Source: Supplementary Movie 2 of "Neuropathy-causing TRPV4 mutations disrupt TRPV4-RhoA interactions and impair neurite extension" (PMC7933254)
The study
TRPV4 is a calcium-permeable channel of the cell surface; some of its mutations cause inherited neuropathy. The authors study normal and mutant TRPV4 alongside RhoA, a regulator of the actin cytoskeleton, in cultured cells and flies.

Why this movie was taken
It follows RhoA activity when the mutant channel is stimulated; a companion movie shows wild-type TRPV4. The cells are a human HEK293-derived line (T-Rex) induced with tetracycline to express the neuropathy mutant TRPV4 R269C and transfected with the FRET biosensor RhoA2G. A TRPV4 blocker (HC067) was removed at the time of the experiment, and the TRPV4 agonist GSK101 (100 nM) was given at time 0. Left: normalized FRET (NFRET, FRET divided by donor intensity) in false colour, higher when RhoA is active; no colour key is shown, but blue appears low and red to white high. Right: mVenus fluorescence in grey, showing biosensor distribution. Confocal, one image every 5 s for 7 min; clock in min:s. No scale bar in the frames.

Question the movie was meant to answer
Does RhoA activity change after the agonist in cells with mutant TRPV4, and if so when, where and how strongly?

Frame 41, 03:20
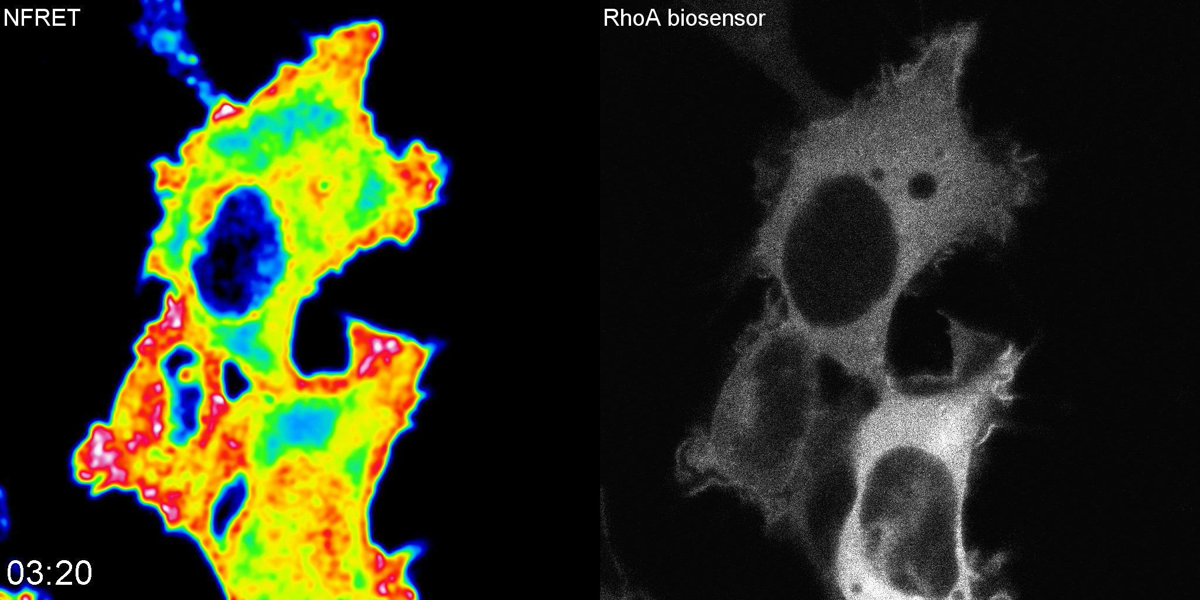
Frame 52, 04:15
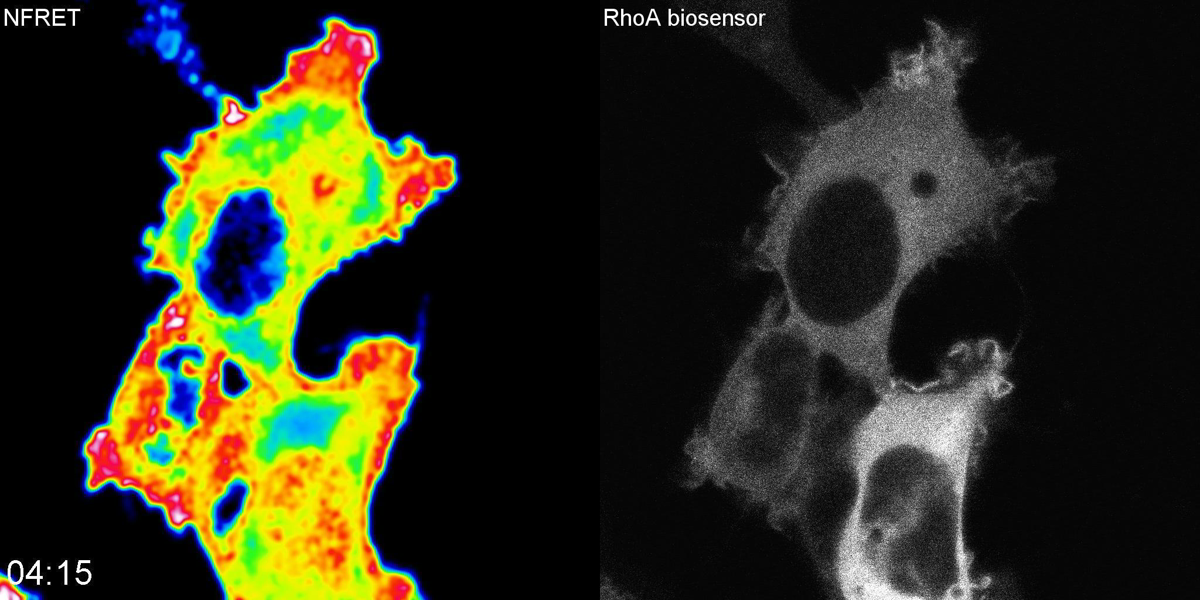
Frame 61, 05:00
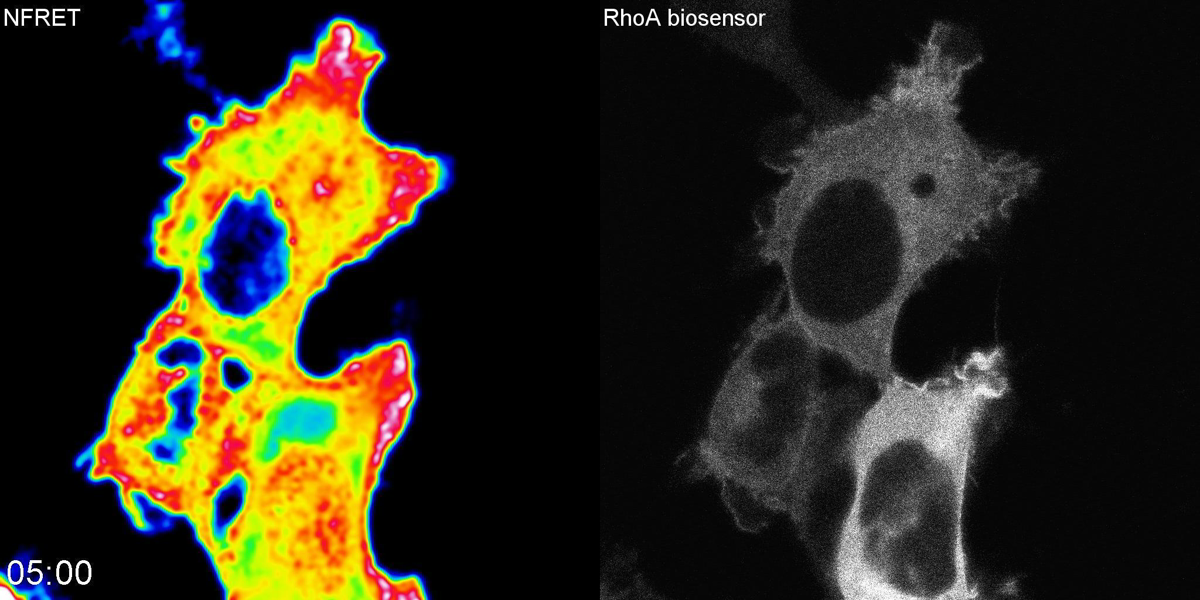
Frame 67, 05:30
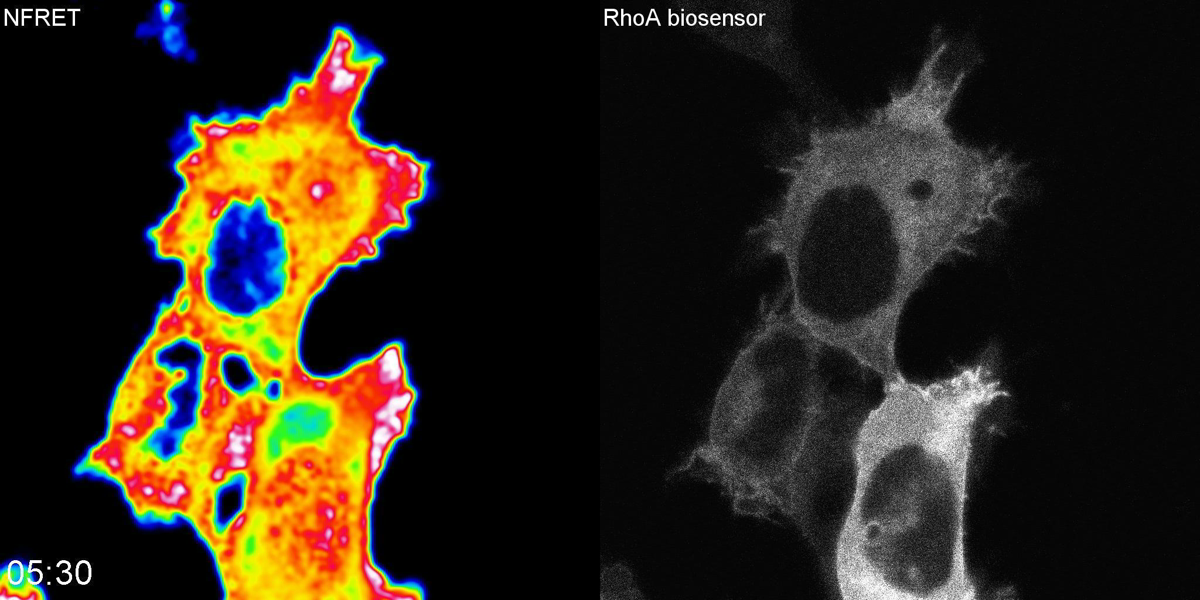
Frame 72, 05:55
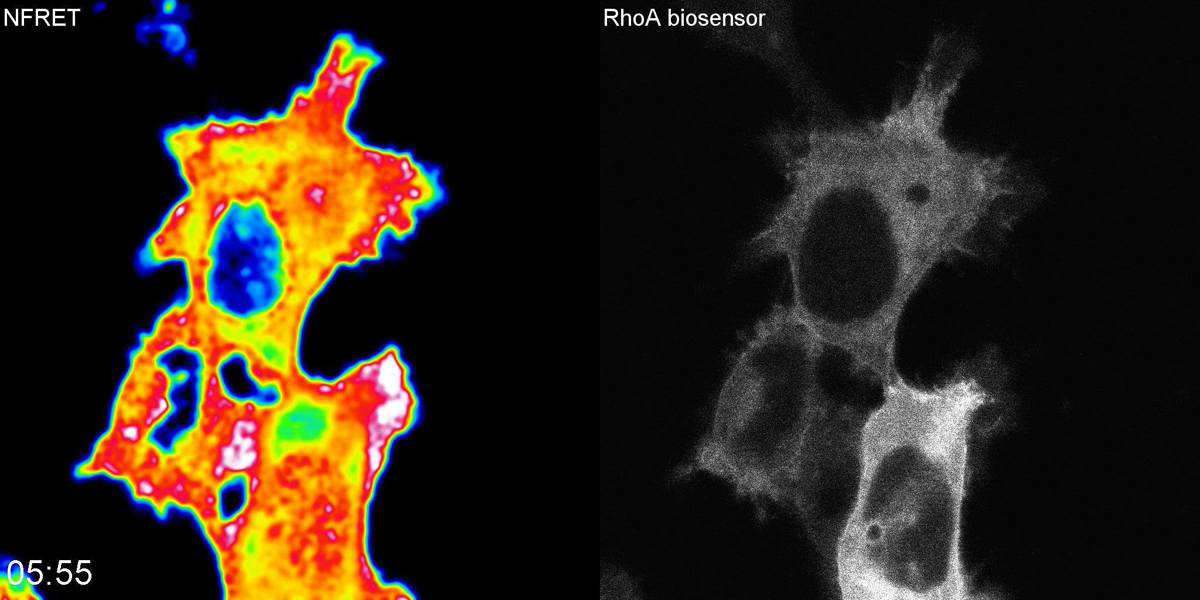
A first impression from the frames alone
RhoA rises in protrusions up to a minute before the cell body. The upper cell's top protrusion gains NFRET from about 3:45 and is among its most active sites by 4:15, while its body keeps low-NFRET cytoplasmic patches until about 4:45. The lower cell's fan also regains activity from about 4:30, ahead of its body. An order from edge to centre is seen. It could mean that R269C channels open first in thin, tensed protrusions, that a small volume lets calcium build up sooner, or that exchange factors are pre-positioned there (all inference). Against it, the top protrusion is folding at the same time and folding can bias the ratio. The rival is that protrusion ruffling came by chance just before an independent global response.

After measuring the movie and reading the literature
One protrusion rises early, not every edge
In 1 of 2 large mutant cells, RhoA activity at one folding protrusion rose about 75 seconds before the main cell-wide rise, while other edges led by seconds or not at all, so a general order from edge to centre is not shown.

The first reader saw RhoA activity rise in protrusions before the cell body and proposed an order from edge to centre. The early rise is real at one place, in 1 of 2 large cells; a general order is not shown. Its cause cannot be tested here, because there is no vehicle movie and no calcium signal in this movie.

In the upper R269C cell, the top protrusion leaves its baseline at about 3:25 and is red by 4:15. Its gain by 4:30 is two to three times any earlier swing in the same region. It is folding and brightening meanwhile, but NFRET climbs most where mVenus does not brighten, so bright folds do not explain it. The protrusion collapses only after about 5:00. The side protrusion shows a small early step.

The body is not clearly silent before 4:45. The cytoplasm beside the top protrusion and the mid-body begin a slight drift at about the same time, though these steps are close to their baseline swings. A weak whole-cell first response therefore remains possible. Edges start higher and gain more, so on this banded colour scale they redden first even when timing is shared (inference).

The main test used fixed bands at increasing distance from the cell border. With the top protrusion included, the outer band leads by about 16 s. Without it, every band reaches half-rise at 290-293 s. In the lower cell the outer band leads by 6-12 s, and kink fits allow up to 20 s for the fan. NFRET frames look smoothed in time, so leads this short carry little weight.

Across 7 cells in 5 movies, none has a whole-edge lead near one minute. Short leads appear in Movies 4 and 5; in one Movie 1 cell the centre is ahead. Movie 3 is mixed: one band set shows no lead, but another and small boxes show about 30 s. Its calcium rises together in all bands.

The most likely account is a local RhoA event at one folding protrusion, followed by a near-synchronous main response; what sets off the first is untested.

The paper says activation is strongest near the perimeter, and Fig. 5c shows this cell's reddened protrusion without comment on order. The nearest paper opened links TRPV4 calcium entry to RhoA in lamellipodia; RhoA starting at the periphery and a two-phase RhoA response to calcium are also in print. What is left is one cell's timing, a modest example of known behaviour.

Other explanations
(1) Weak whole-upper-cell first agonist response, largest at the protrusion. For: onsets within about 15 s in the neck, patch and mid-body; deepest band at 0.20 of its rise by 4:30. Against: patch and mid-body steps are close to baseline swings; one band barely moves (0.03). About 0.25.
(2) True edge-first order (channels open first, small volume, or exchange factors in place). For: the 75-s lead at one protrusion; short leads in Movies 4 and 5, perhaps Movie 3 and the lower cell. Against: 0 of 7 cells show a whole-edge lead near a minute, and in one Movie 1 cell the centre leads. Movie 3 calcium reaches half-rise together in its bands (582, 579, 581 s; 580 and 580 s), so no edge lead in calcium; a 10-s frame and a cytosolic dye could miss one. Timing cannot tell the three mechanisms apart. About 0.17.
(3) Folding or thickness artefact as sole cause. For: neck mVenus rises 48%; bright folds appear then. Against: within the protrusion NFRET rises more where mVenus does not brighten (14.0 against 7.6). The in-frame mVenus-NFRET correlation is -0.41, so some intensity bias is not excluded. About 0.08.

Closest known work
Nearest: PMC11974816 (opened by keyword). Same RhoA2G sensor; TRPV4 calcium entry raises RhoA in lamellipodia, RhoA peaks at protruding edges, and a blocker removes that. Differs: fibroblasts, native channel, pattern under inhibition rather than onset order after agonist.
PMC4857094 (opened by keyword): RhoA/C activation mainly peripheral after thrombin, and starting at the periphery after nocodazole, before contraction. Differs: endothelium and stimuli.
PMC4592971 (opened by keyword): RhoA sensor activated mainly at the periphery through p63RhoGEF. Differs: GPCR route.
PMC11548655 (opened by keyword): ionomycin raises RhoA in two phases (first peak at 4 min, second from about 8 min). Differs: fibroblasts, slower, not by region.
PMC8942371 (abstract only): high RhoA precedes local retractions.
PMC4766498 (abstract only): Rho GTPase activity fluctuates at the edge on subminute times.
Left as new: one R269C cell in which a protrusion's rise precedes the main agonist response by about 75 s.

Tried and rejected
Moving distance-from-edge bands change membership as edges fold, so fixed bands replaced them. Small boxes at Movie 3 edges jump as the mask changes. A first Movie 3 band run failed in its deepest band but its third band suggested a 30-s lag on a gain of only 1.8 units; the repeat had too few deep pixels (53) to check it, so that point stays open. Bootstrap at the top tip was not possible (one stable block). Folding as sole cause was tested and not favoured. Retraction as the trigger is not shown: the area of the box holding the top protrusion was steady at 3:30-4:30 and collapsed only after about 5:00, although it had shrunk between 1:30 and 3:00.

